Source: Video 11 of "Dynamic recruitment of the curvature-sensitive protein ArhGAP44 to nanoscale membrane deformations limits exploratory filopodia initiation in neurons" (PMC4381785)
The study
The authors change the levels or activity of ArhGAP44 in cultured rat hippocampal neurons and film the thin protrusions (filopodia) on dendrites. ArhGAP44 has a membrane-curvature-sensing N-BAR domain and a GAP domain that acts on the small GTPases Rac1 and Cdc42.

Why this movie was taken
It belongs to a set testing how ArhGAP44 and Rac1 relate, by expressing them alone or together. This neuron was co-transfected with wild-type human Rac1 and ArhGAP44(R291M), a point mutant made to reduce GAP activity, at day 11 in culture and imaged live 24 h later on a spinning disc confocal. One greyscale fluorescence panel shows a short stretch of dendrite; the caption does not say which fluorescent label is displayed. Eight frames, one every 60 s, clock 0 to 7 min; scale bar 2 µm. The paper uses "node" for a thickened region of the dendritic shaft.

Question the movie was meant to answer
With both proteins expressed, do the dendritic shaft and any protrusions change over several minutes, and if so where and when?

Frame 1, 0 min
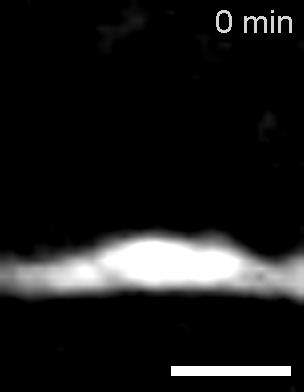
This dendrite is starting the movie without any filopodium; its shaft swells into a node about 2.2 µm long, which bulges on one flank while the opposite flank stays nearly straight. In dendrites generally, filopodia form when actin polymerising under the plasma membrane pushes it outward. Rac1 in its GTP-bound state drives branched actin assembly through WAVE and Arp2/3, and GAP proteins end that signal by speeding GTP hydrolysis. ArhGAP44 could place this brake locally, because its N-BAR domain senses membrane curvature and its GAP domain acts on Rac1 and Cdc42. The R291M mutant should still reach curved membrane but inactivate Rac1 poorly, while the neuron's own ArhGAP44 and other GAPs are presumably still present. Pairing it with extra Rac1 therefore asks whether ArhGAP44 needs its GAP activity to restrain Rac1.

The node is brighter than the neighbouring shaft, but by how much cannot be read: the node is saturated and the shaft beside it already approaches that ceiling. More volume in a thicker segment, or a local concentration of the labelled protein, could explain it. Nodes also form in neurons carrying only a fluorescence marker, as another movie of this set shows, so a node by itself does not point to Rac1 or R291M. A low, dimmer shoulder rises from the bulging flank near one end of the node. It could be a small membrane ruffle or an incipient protrusion, but a single frame cannot show whether it is growing.

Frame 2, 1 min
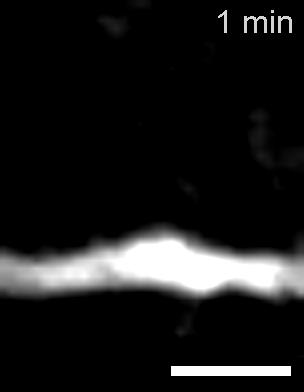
The node is reshaping within a minute but has not sent out a clear filopodium. Its bright core has lengthened by roughly 0.6 µm along the shaft as the dimmer segment on one side filled and swelled from about 0.7 to 0.8 µm across, while the bulging flank has narrowed to a single peak about 0.1 µm higher. The shoulder near that end has sunk back, so it was more likely a brief ruffle than an incipient protrusion. The opposite flank, straight before, now bows outward in a shallow bump of about 0.1 µm.

Membrane pushing out on one side while settling on the other suggests cortical actin being assembled and dismantled at several sites, probably with Rac1-driven branched networks contributing. The swelling of the neighbouring segment fits cytoplasm or an organelle moving along the dendrite better than a cortical push. A very faint thread about 0.5 µm long hangs from the crest of the new bump and ends in a small spot. It is no brighter than isolated background specks, so I would not call it a filopodium yet, but because it joins the bump, a very thin or out-of-focus one cannot be excluded.

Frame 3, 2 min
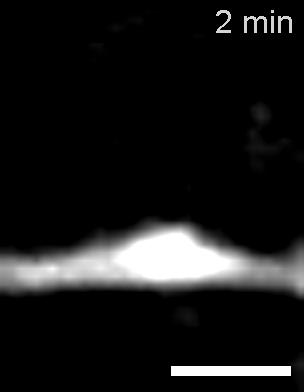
The node has gathered back into a compact, one-sided swelling, and it still has no filopodium. Its bright core has shortened from about 2.8 to 1.9 µm. The segment it filled a minute ago has emptied, and at about 0.6 µm across it is now slimmer and dimmer than at the start. The bump on the opposite flank has flattened, so neither that bump nor the lengthening was the start of lasting growth. The original bulging flank keeps its peak, now steeper on one side but no taller relative to the shaft, because the whole dendrite has shifted sideways by about 0.1 µm.

That persistence suggests one side of the node is the favoured site for membrane support, probably by a cortical actin network that turns over while Rac1 remains active. The emptied segment fits cytoplasm or labelled protein having passed through it as a brief pulse, though saturation hides whether the node took it back. The faint thread is now a smudge about 0.2 µm off the flank with no link to the shaft. That weakens a reading of it as a filopodium, although its return at nearly the same place suggests a real faint object beside or out of focus below the dendrite.

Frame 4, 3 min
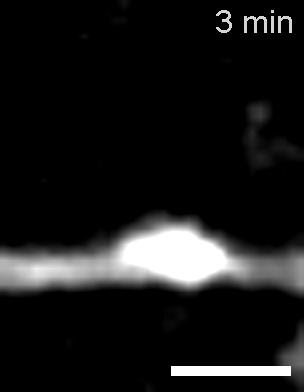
The node is still remodelling its edges without sending out a filopodium. Its bright core has shortened again, from about 2 to 1.8 µm, with blunter ends, and the steep peak on the bulging flank has rounded off. Over that flank the dim margin has spread outward by roughly 0.1 µm into two low crests, probably thin membrane containing little labelled material, as a small ruffle would. They are wide and shallow, unlike a filopodium, and close to the size of the earlier fluctuations.

The opposite flank bows outward again after flattening at 2 min. This weakens my suggestion that one side is the favoured site: both flanks seem able to bulge and settle within a minute or two. Rac1-driven branched actin turning over beneath the membrane could do this, but contents shifting inside the node or a focus change could too. The neighbouring shaft stays slender and smooth, so the visible reshaping remains concentrated at the node.

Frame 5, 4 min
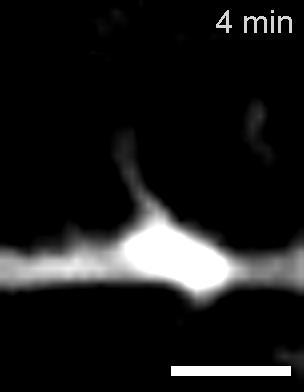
The dendrite has now sent out a filopodium from the bulging flank of its node. Within one frame interval, a thin process about 1.6 µm long has appeared, slightly curved and fading toward its tip. If it grew from the surface, it averaged at least 1.6 µm/min, although an existing process swinging into focus could look as sudden. Its broad, tapering base stands where one of the two low crests lay at 3 min, so that crest, which I judged close to fluctuation, may have been its precursor. Two smaller outgrowths appear in the same minute. On the opposite flank the bump has sharpened into a short point, roughly 0.3 µm further out, and on the neighbouring shaft, about 1.4 µm from the filopodium and on its side, a low projection of about 0.25 µm has risen.

The wide base fits a branched actin network. In cultured mouse cortical neurons, Arp2/3 starts dendritic filopodia and the Ena/VASP protein EVL elongates them, without the tight fascin bundles of other filopodia (PMC9998662). Three outgrowths at once suggest a burst of actin assembly along this stretch, probably helped by extra Rac1, or partly a shared change of focus. In the companion movies, Rac1 alone produces long processes, whereas R291M alone produces only short stubs. Rac1 is thus the likelier driver here, but one dendrite cannot prove it.

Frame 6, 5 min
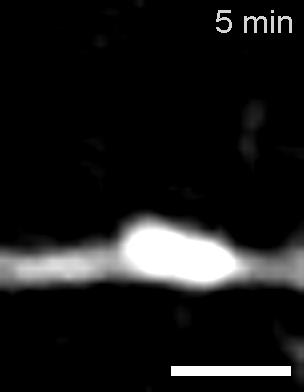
The dendrite has lost its filopodium within a minute, and the node is back to a smooth swelling. The process was absent at 3 min, so it was visible for less than 2 min. If it retracted, it shortened by at least about 1.6 µm/min, probably as tip polymerisation stalled while retrograde flow and filament disassembly continued. The process could have swung out of focus, but its broad base has gone too while the node stays sharp, which favours retraction. Only specks as weak as background remain nearby.

The flank that carried it is now a rounded lobe, perhaps holding some of the returned membrane and cytoplasm. The point on the opposite flank has settled into a shallow bump, and the low projection on the neighbouring shaft has flattened. All three outgrowths therefore appeared and disappeared together, which suggests a shared, brief cause: a burst of actin assembly followed by collapse, or less probably a passing shift of the focal plane. Extra Rac1 with the GAP mutant evidently did not stabilise this filopodium. Initiation and persistence may be controlled separately, and the neuron's own GAPs could still end Rac1 signalling.

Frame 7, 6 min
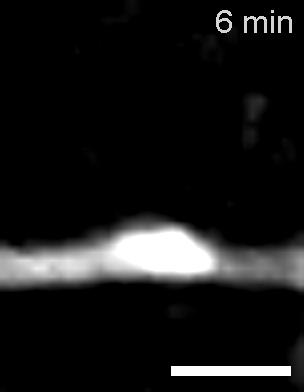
The dendrite has not sent out another filopodium; instead its node is losing some of its labelled content. The node's signal has fallen by about a sixth, and because its centre is saturated the true loss may be larger. Both ends of the bright core have moved the same way along the shaft, by about 0.2 and 0.4 µm, and the core has shortened from about 1.8 to 1.6 µm. The shaft on the side toward which it moved has brightened by about a tenth, while the shaft on the other side is unchanged. That pattern fits contents sliding out of the node along the dendrite better than membrane being pushed outward at one edge, although a thinner part of the node coming into focus could add to the loss.

The rounded lobe left after the filopodium disappeared has lost its bright filling, though a dim margin still stands at nearly the same height, perhaps a thin ruffle. Beside it the core now forms a blunt corner, within the range of earlier fluctuations. The opposite flank has flattened again, so its bumps continue to come and go. The node shows no regrowth in this minute, so extra Rac1 together with the GAP mutant is not driving continuous protrusion here.

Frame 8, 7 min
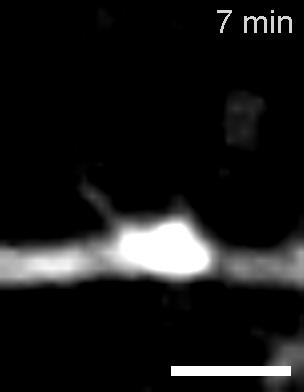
The dendrite has sent out a filopodium again, from the same flank of the node that carried the earlier one. Within one interval a thin, dim process about 0.9 µm long has appeared at one end of the node, leaning away from it. If it grew from the surface, actin extended it by at least 0.9 µm/min. With one frame a minute this is only a lower limit, as it was for the first event, so the two speeds cannot be ranked, and a process entering focus could look the same. A second, shorter point, roughly 0.3 µm, rises above the blunt corner seen at 6 min, so that corner, which I put down to fluctuation, may have been its precursor.

Two outgrowths on one node fit local, repeated initiation, perhaps from actin assembly driven by the extra Rac1 that the mutant GAP fails to switch off. Renewed protrusion also qualifies my 6 min reading: activity here is intermittent, with quiet minutes between bursts. The movie ends before either outgrowth's persistence can be judged, and one neuron cannot assign the cause to Rac1 or R291M.

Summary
A dendrite starts a filopodium when actin assembly pushes its membrane outward, and Rac1-GTP promotes branched assembly until GAP proteins switch it off. Here extra Rac1 was paired with ArhGAP44(R291M), which should still sense curved membrane but brake Rac1 poorly.

From 0 to 3 min the dendrite had no clear filopodium. Its node changed shape at low amplitude, with bumps rising and settling on both flanks, and the shaft segment on one side swelled at 1 min, then emptied and stayed slimmer and dimmer. At 4 min a filopodium about 1.6 µm long stood on the bulging flank, on a broad, tapering base, while the opposite flank formed a short point and the shaft on the other side of the node a low projection. All three had gone by 5 min. At 6 min the node had lost about a sixth of its signal and carried no filopodium. At 7 min a dimmer process about 0.9 µm long and a shorter point appeared on the flank that had carried the first filopodium.

The node therefore protrudes intermittently, probably through cortical actin turnover. Neither actin nor Rac1 activity was visualised.

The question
Yes. For this dendrite the movie answers clearly where and when, at one-minute resolution. The largest changes are at the node, whose outline differs in every frame; the neighbouring shaft changes less, swelling on one side at 1 min and rising in a low projection on the other at 4 min. A clear filopodium is absent through 3 min, present at 4 min, and gone at 5 and 6 min; a second process and a short point appear at 7 min. The 4, 5 and 7 min frames show this best.

It answers only partly whether these were growth and retraction, because processes could cross the focal plane. It does not by itself show how ArhGAP44 and Rac1 relate. In the companion movies one Rac1-alone dendrite carries several processes up to about 2 µm that change every minute, and an R291M-alone dendrite only stubs of up to about 0.7 µm. That makes Rac1 the likelier source of the filopodia here, but these are single examples; counts across neurons, including Rac1 with wild-type ArhGAP44, are needed.

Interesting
1. The node compacted before its first filopodium: its bright core shortened from about 2.2 µm at 0 min to 1.7 µm at 3 min, and its swollen outline shortened too. The segment on one side emptied meanwhile, so redistribution of cytoplasm may explain this as well as actomyosin contraction. Compaction is fairly certain up to 3 min; later the core kept shortening while the outline widened again at 7 min. A causal link is a guess. Blebbistatin with a volume marker and an F-actin probe would test it.

2. Three outgrowths at 4 min, on both flanks of the node and on the shaft 1.4 µm from the filopodium, appeared and vanished together, and the 7 min filopodium rose about 0.8 µm from the first. Initiation may therefore come in bursts over a zone rather than at one fixed site. I am moderately sure, since a focus shift could also synchronise them. Imaging membrane, F-actin and a Rac1 activity sensor every few seconds could show whether activity precedes each site.

3. Both filopodia leaned toward the same end of the node, and very faint specks lay between their tip positions at 5 min. One process might have swung through focus rather than retracted and regrown. I think this less likely, because the first base vanished. Fast z-stacks with a bright membrane label would decide.

